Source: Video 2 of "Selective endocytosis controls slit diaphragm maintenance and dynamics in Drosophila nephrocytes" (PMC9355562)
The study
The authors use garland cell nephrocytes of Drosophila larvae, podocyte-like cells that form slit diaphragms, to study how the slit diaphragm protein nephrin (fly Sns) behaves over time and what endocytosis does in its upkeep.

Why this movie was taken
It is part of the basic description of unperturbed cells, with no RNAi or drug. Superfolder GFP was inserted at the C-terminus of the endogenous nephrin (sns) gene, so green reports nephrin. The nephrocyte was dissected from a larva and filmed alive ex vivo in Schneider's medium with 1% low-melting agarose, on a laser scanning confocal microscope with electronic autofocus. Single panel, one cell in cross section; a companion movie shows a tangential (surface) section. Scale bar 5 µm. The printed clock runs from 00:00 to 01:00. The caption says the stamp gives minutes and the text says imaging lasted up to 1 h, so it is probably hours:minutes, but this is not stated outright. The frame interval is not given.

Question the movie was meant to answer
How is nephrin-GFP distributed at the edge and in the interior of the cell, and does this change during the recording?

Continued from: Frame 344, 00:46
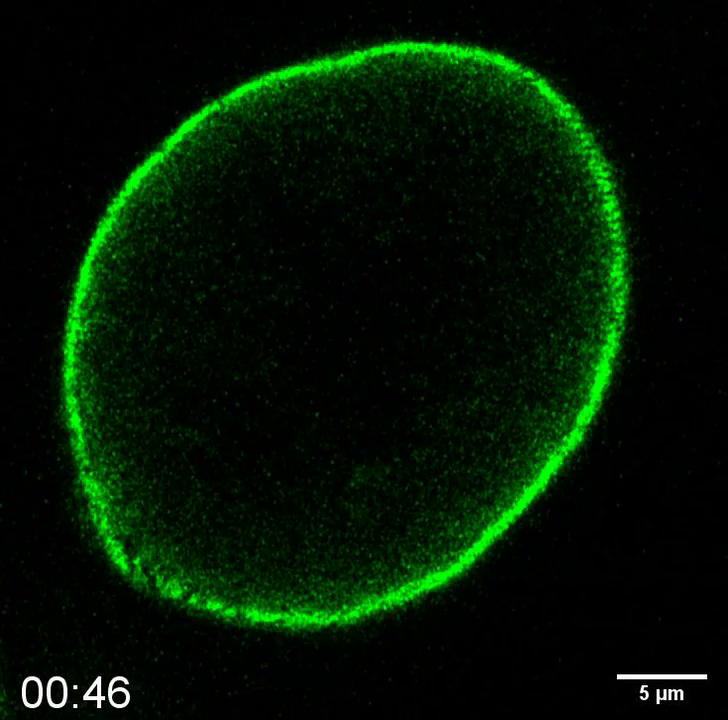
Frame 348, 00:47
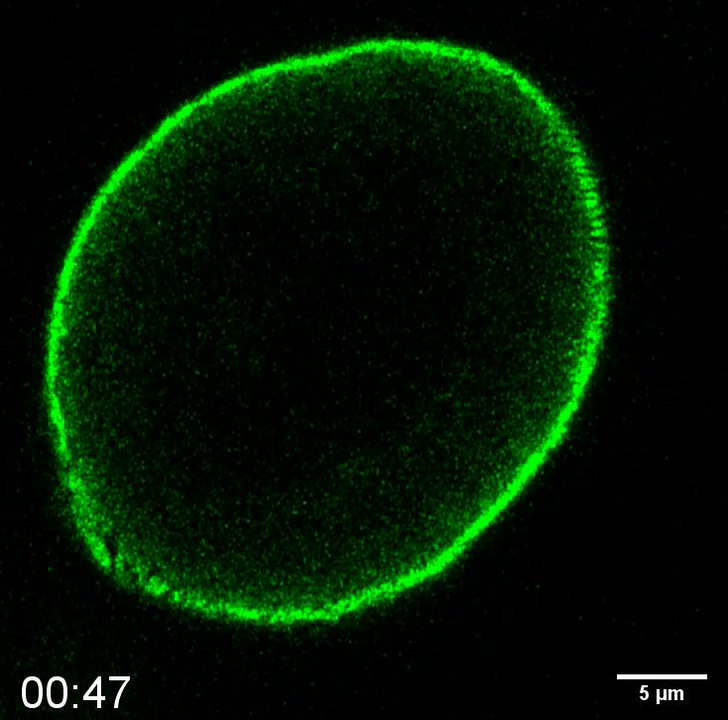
The nephrocyte keeps its nephrin at the surface, and the rows in which it is probably arranged now show more clearly. On the upper side flank the beading sharpens into a short comb of nephrin-rich bars crossing the edge, and the strands at the corner facing the probable neighbour persist, with a narrow dark gap between them. Motion during scanning should roughen both sides of the cell at the same level, yet the opposite flank stays smooth. This weakens the earlier motion explanation and favours diaphragm rows cut at a slant, so the gaps need not mean nephrin loss.

Passive drift carries the whole cell about 1 µm with almost no further narrowing, which gives no support to shrinkage.

The lower flank away from the neighbour stays continuous, its haze no deeper. The faint deep patch may still be there, weaker and shifted with the cell. It could be dim endosomes or autofluorescence, but it cannot be linked to surface nephrin.

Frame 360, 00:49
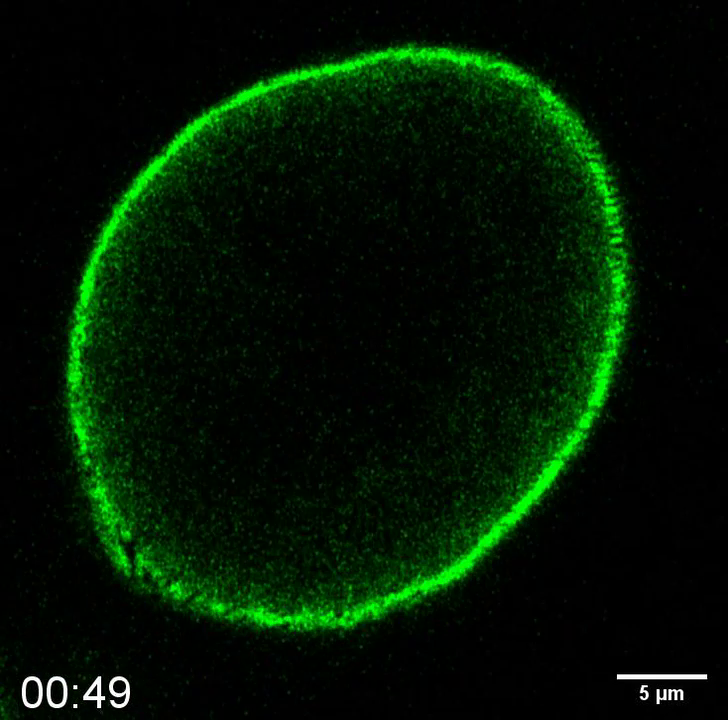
The nephrocyte keeps its nephrin at the surface, and the pattern within the line looks like a lasting feature of the cortex. At the corner facing the probable neighbour, the narrow dark gap between nephrin-rich strands persists and moves with the cell, now clearer. That fits a space between diaphragm rows cut at a slant; nothing pinches off beside it, so it does not indicate nephrin uptake.

The cell edges back by about 0.25 µm, then shifts the other way by about 1.4 µm in two abrupt steps. Such jerky movement suggests the stage or sample slipping. The cross section shrinks by less than 2% in area, most visibly along its long axis, in keeping with the slowly changing slice.

The comb on the upper side flank remains visible with its bars at the same places along the cortex before and after the shift. Scanning jitter would not reproduce them there, so it is unlikely to be the cause.

The deep patch is no longer distinct, no vesicle can be followed, and signal inside rises no faster than blur outside the edge, so no net internalization is visible.

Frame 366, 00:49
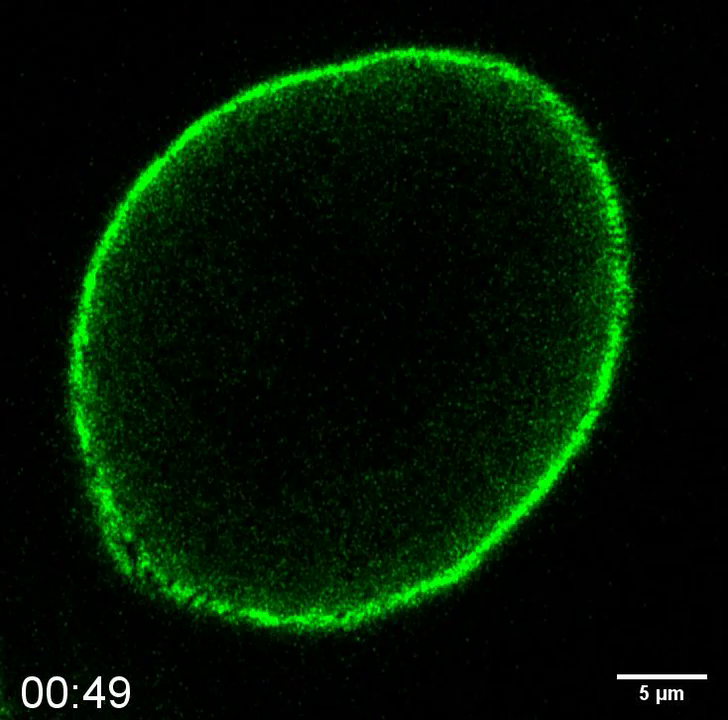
The nephrocyte keeps its nephrin at the surface, and the arrangement of its cortex does not visibly change. The clock has not advanced, so if it reads hours:minutes this took under a minute. The whole cell is carried sideways by only about 0.1 µm, with opposite edges moving together and its area unchanged, so there is neither shrinkage nor a detectable focal change in this step.

At the corner facing the probable neighbour, the wedge-shaped dark gap between short nephrin-rich strands stays in place, with finer gaps along the line beside it. The comb on the upper side flank looks slightly less regular, but most bars keep their positions, and the difference is within what noise and a very small change of slice would give. A pattern that holds still from one image to the next is what rows of diaphragms anchored in the cortex should show, although so short a time says nothing about slow turnover of the molecules within them.

No vesicle leaves the surface and the haze is no deeper, so no net internalization is visible.

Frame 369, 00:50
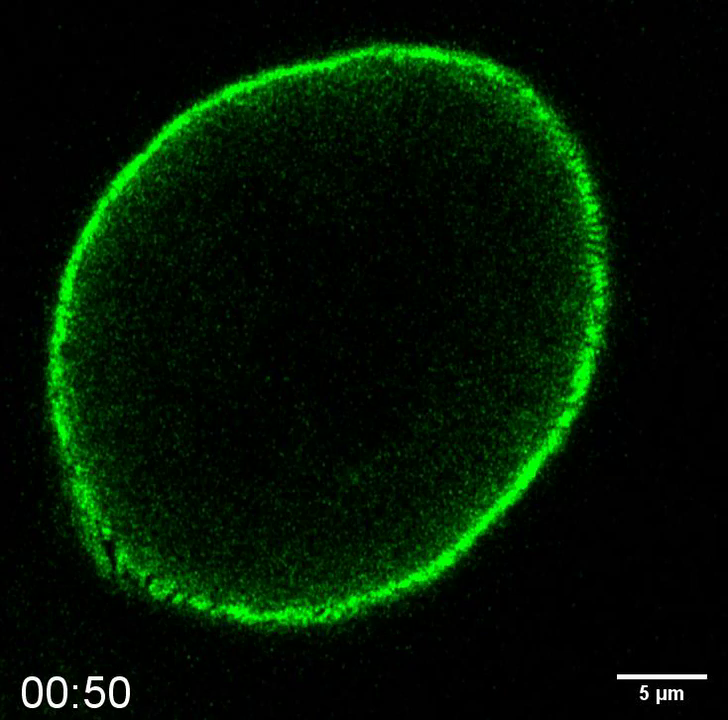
The nephrocyte keeps its nephrin at the surface, and the rows it probably forms keep their pattern while the cell is carried about 1.2 µm sideways. Opposite edges move together and neither length nor width changes clearly, so this is passive drift, with no further sign of shrinkage.

At the corner facing the probable neighbour, the dark slit beside short nephrin-rich strands persists and travels with the cell. One strand next to it curves into a small loop, but it lies within the cortical line, so it is more likely diaphragm rows bordering a nephrin-poor patch than a vesicle. The comb on the upper side flank also keeps its bars. Surviving so large a shift shows that both patterns belong to the cell's cortex.

The lower flank away from the neighbour now breaks into short, slightly stepped segments toward its upper end, perhaps from scanning during drift. No nephrin can be followed inward from them, and the haze is no deeper.

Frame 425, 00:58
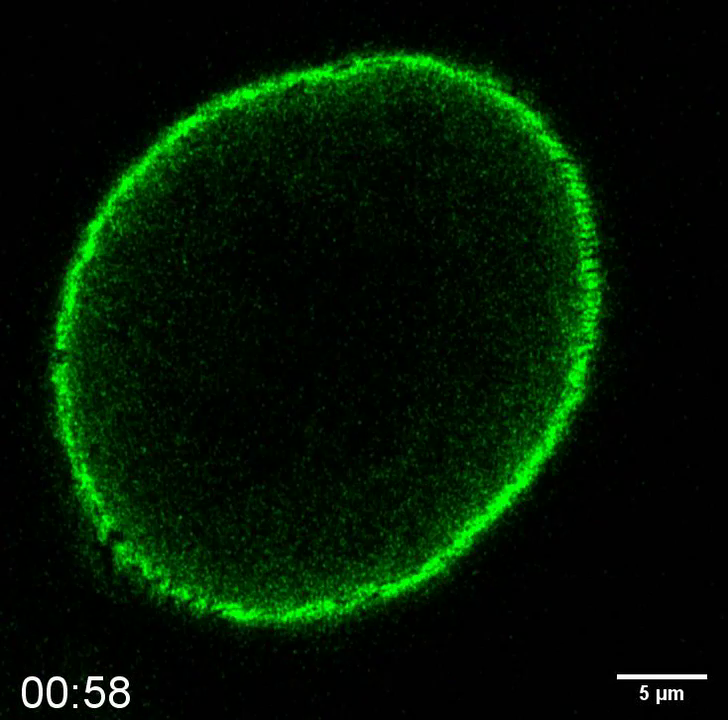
The nephrocyte still holds its nephrin at the surface, but its cortex is probably being cut at a greater slant. Over about eight minutes, if the clock reads hours:minutes, the cross section loses roughly 1.1 µm along its long axis and 0.4 µm across it. The comb-bearing end recedes most, by 0.6 to 0.8 µm, while the lower flank away from the neighbour hardly moves. Meanwhile the nephrin line turns broader, dimmer at its crest and grainier, and the comb lengthens. Blurred signal rises by similar small amounts inside and outside the edge. A focal plane moving further from the widest level of a tilted cell explains these together; shrinkage alone would not put more signal outside the edge, though some shrinkage may add to it.

At the corner facing the probable neighbour, the dark slit persists through most of the interval, then narrows to a small gap, and the loop beside it is lost. No vesicle is seen leaving, so this is more likely a new slice through the diaphragm rows than uptake. Nearly an hour in, if that clock reading is right, nephrin has no selective interior build-up. Balanced turnover remains possible.

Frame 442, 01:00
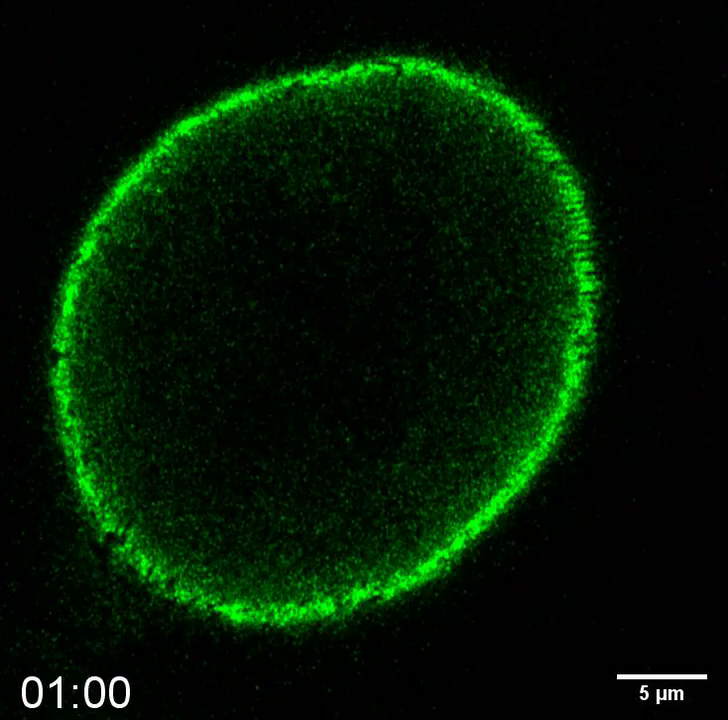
The nephrocyte ends the recording with its detectable nephrin still at the surface, while its cortex is probably cut at a still greater slant. The comb of nephrin-rich bars on the upper side flank keeps a spacing of about half a micrometre where it is most regular, close to that of the diaphragm rows in the companion surface movie. Late in the interval it spreads up toward the shallow dent, and the small notch that bordered it is lost. The cell's long axis shortens by a further 0.6 to 0.7 µm, as the comb-bearing end and the opposite corner both draw in. Diaphragm rows coming into a new slice explain this better than new rows forming within a minute or two, if the clock reads hours:minutes.

The small gap at the corner facing the probable neighbour persists with no vesicle beside it. Interior signal rises slightly, matched by blur outside the edge.

Over the whole recording, nephrin shows no selective shift from edge to interior; only faint spots that never travelled inward were seen. Nephrin may be stably anchored or removed and replaced at matching rates; separating these would need photobleaching, pulse-labelling or blocked endocytosis.

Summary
The garland nephrocyte filters larval hemolymph. In other work, nephrin (Sns) and Kirre form slit diaphragms across the mouths of membrane channels (PMC12489029), and filtered cargo is endocytosed along those channels (PMC10851022). In this movie, the cell kept nearly all its detectable nephrin at the surface from 00:00 to 01:00. The line was thin and unbroken at first, with a weak haze beneath it and a nearly empty centre. One faint nephrin-positive spot, about 1.3 µm beneath the flatter flank, stayed at a fixed place from the first minutes until about 00:17 and was detectable again there from about 00:22 to 00:28. It never moved inward.

Passive drift carried the cell several micrometres. The cross section grew rounder: its long axis shortened throughout, from about 37 to 32 µm, while its short axis first widened from 26.7 to 28.2 µm and then fell to 27.2 µm. From about 00:46, the line became beaded, then comb-like, with dark gaps at the corner facing a probable neighbour, and by 01:00 it was broader and grainier around most of the circumference. The optical section probably moved off the cell's widest level and cut diaphragm rows at a slant; some shrinkage or rotation cannot be excluded. Nephrin is either anchored or replaced as fast as it is removed.

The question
Nephrin-GFP lies in a narrow band at the cell edge, while the interior holds only a weak haze and one or two faint spots. The movie answers this part clearly, best in the frames at 00:00, 00:22 and 00:38. Averaging many images also shows a dim round area, roughly 6 to 9 µm across, probably a nucleus or autofluorescence.

Whether this changes is answered partly. Up to about 00:38, edge and interior signals are nearly constant. Later the line broadens and the weak deep signal about doubles, but signal just outside the cell rises by a similar amount, so this is best read as out-of-focus light rather than nephrin moving inward. Other work on nephrocytes finds that diaphragm proteins are endocytosed and recycled through clathrin and Rab11 (PMC8111712), so stable localization does not mean stable molecules: balanced removal and return would look the same, and dim vesicles could be missed.

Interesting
1. The cortex shows bars about half a micrometre apart on the upper side flank (00:47, 01:00). They are probably diaphragm rows, with fairly high confidence: the spacing matches rows in the companion surface movie, the bars keep their places along the cortex between images, and opposite sides of the cell share no line-by-line jitter. A z-stack joining cross section and surface would confirm it.

2. The faint spot beneath the flatter flank (00:14) stays at one depth and place for minutes and briefly looks hooked toward the membrane. A nephrin-bearing infolding or deep channel is more likely than a travelling endosome, with low to moderate confidence. An early endosome marker and a membrane dye would distinguish them.

3. The corner facing the probable neighbour shows a nephrin-poor gap for more than ten minutes (00:47, 01:00). It could be ordinary space between rows or a contact zone that excludes diaphragms. Confidence in a contact zone is low, because touching membranes are not visible. A membrane marker with Kirre labelling across both cells would test this.

4. From about 00:29 the cross section loses about 14% of its area. In a roughly ellipsoidal cell, focal drift alone would need to be around 5 µm, which is large with autofocus. The rising light outside the edge supports focal drift, but the unequal change of the two axes suggests tilt, rotation or rounding as well. Confidence is moderate that focus contributes and low for shrinkage. Time-lapse z-stacks with an independent membrane dye would separate these.

